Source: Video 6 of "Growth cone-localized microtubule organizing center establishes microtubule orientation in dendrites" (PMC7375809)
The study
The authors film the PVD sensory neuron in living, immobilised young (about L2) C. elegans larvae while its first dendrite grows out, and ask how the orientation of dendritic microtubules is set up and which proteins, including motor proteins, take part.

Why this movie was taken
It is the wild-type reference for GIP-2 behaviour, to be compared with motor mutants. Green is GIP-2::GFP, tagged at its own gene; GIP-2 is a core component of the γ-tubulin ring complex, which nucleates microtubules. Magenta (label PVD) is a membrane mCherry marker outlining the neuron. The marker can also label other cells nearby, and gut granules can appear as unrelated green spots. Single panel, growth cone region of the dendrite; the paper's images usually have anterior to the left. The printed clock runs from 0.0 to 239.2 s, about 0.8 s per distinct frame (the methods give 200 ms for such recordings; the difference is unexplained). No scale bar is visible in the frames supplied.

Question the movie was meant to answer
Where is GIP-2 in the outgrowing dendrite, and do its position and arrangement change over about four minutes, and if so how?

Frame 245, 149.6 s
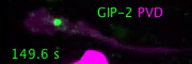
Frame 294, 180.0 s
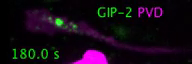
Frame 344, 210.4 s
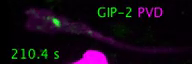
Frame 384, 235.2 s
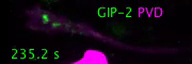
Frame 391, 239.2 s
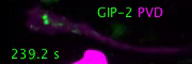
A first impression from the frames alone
A beaded GIP-2 arm becomes a continuous strand, its end comes away, is bridged again, separates and fades. A chain of beads grows from the cluster as the main mass shrinks, reads as a continuous curved strand at about 201-204 s, and leaves a bright end body beyond a gap at 204.8 s. Shrinkage of the main mass suggests that material is drawn out rather than newly focused. Endosomes in other cells are pulled into tubules by motors and cut. If γ-tubulin coats such a tubule, a nucleation pool could be divided by membrane fission. Vesicles strung along a microtubule would look similar.

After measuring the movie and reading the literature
A brief strand of a microtubule-starting protein
In one growing worm nerve branch, a protein that starts microtubules briefly stretches from its cluster as a beaded strand whose end comes apart; this fits the scatter-and-regroup movement already reported in the paper, but the images cannot tell separate bodies from a membrane tube being cut.

GIP-2 marks where microtubules start in the growing PVD dendrite. The first reader saw a beaded arm leave the GIP-2 cluster, become a strand, lose its end, be bridged, part again and fade. This happens once, in one animal. It is real in the pixels, and brief: the continuous look is three unique images, the first gap one, the bridge one and the last gap two, because about a quarter of the frames are repeats.

What cannot be decided should be said first. Whether this is a membrane tubule being cut needs an endosomal membrane marker and several focal planes, and neither exists here. I compared a row of separate bodies with a tube, giving both the same number of free parameters. Of 17 images, 5 favour bodies, 2 favour the tube (one of them the bridge) and 10 favour neither. Synthetic beads and tubes with realistic noise were often misassigned, so the test has little power. An earlier, less fair fit had favoured beads in most images; I withdraw that as proof.

What is measured: as the arm grows, it gains about 3,100 units and the body loses about 2,800, so the sum stays within 2%. Both readings predict this. The sum then falls 15% when the end body fades, and the body does not regain it at once. It returns about six seconds later with new spots in the arm, so part of the material probably left the focal plane (inference).

I still favour separate endosomes, at about 75%. A bright spot part way along the arm is seen just before the end body brightens, and those three images (327-329) are where beads fit clearly best. Spots stand on the same line before and after, and the main mass later moves to where the end body had been. The paper's EM reports clusters of vesicles there. Tracks and motors were not imaged in this movie.

A dynein mutant movie also shows beaded arms; a kinesin-1 mutant movie shows none but its cluster lies in the cell body. That is one animal each.

The source paper already reports that GIP-2 scatters into puncta when moving and regroups when pausing, cites this movie, shows it at 200 and 210 s, and plots the diameter rising at this time. Its model has separate endosomes moved by kinesin-1 and regrouped by dynein. Tubule detachment needing kinesin-1 is known in immune cells, without gamma-tubulin. What remains is a short-lived shape in one event whose cause is open; a cut tubule keeps about 12%.

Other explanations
Endosomal tubule drawn out and cut, about 12-15%, inferred. For: sum kept within 2% as the arm grows (bead departure predicts the same); end-to-end signal in 3 images; tube preferred in 2 of 17 images including the bridge; kinesin-1 and microtubules are needed for tubule detachment in another cell type. Against: beads preferred in 5 of 17, strongest in 327-329; the rejoining in one 0.8 s image needs refusion or a thin unseen link; the paper's EM reports vesicles. A patchily coated tube is not separable from beads by this test.
Movement out of the single focal plane, about 5-10% as the main cause of gap and fade, and likely a contributor: the sum falls 15% at 340-346 and returns. Against as the sole cause: in 335 the end body brightens while the gap darkens.
Repeated-frame or compression artefact as the cause of the whole event, under 1%: the arm persists over about 13 unique images. Single-image details (335, 336) are less secure.

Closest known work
PMC7375809 (source, opened): nearest. Same movie; the dispersal and regrouping and this event's diameter change are reported. Left over: the three-image continuous look and the gap-bridge-gap of the end, in 1 event, with no established meaning.
PMC9714909 (opened, passages): dynamic GIP-2 puncta overlapping RAB-11 at the growing PVD tip; no strand or fission in the passages read.
PMC7156633 (opened, passages): kinesin-1 and microtubules needed to detach early endosome tubules in mouse dendritic (immune) cells; no gamma-tubulin.
PMC7239482 (not opened, abstract opening): tubule fission in worm intestine.
PMC7067398 (not opened, abstract opening): endosomal Wnt proteins and nucleation in fly dendrites.

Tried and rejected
First bead-against-tube fit: beads had the higher R2 in 15 of 17 images of 319-340, but that model had one more free parameter and gave the tube no free inner end. With equal parameters and a free tube end this fell to 5 for beads, 2 for the tube, 10 undecided, and the earlier reading of the gap as a middle bead stepping back and forth is no longer claimed as shown: 335 and 337 are undecided and 336 prefers the tube. The first synthetic controls looked good only because the noise was simple; correlated noise removes the power.
Moving mask on the brightest pixel: dropped, it jumps between bodies after about frame 350. Conservation of signal: fails to separate the two readings. Thickness: unresolved. Magenta marker along the arm: no clear line, but it is a plasma membrane outline, not an endosome marker.

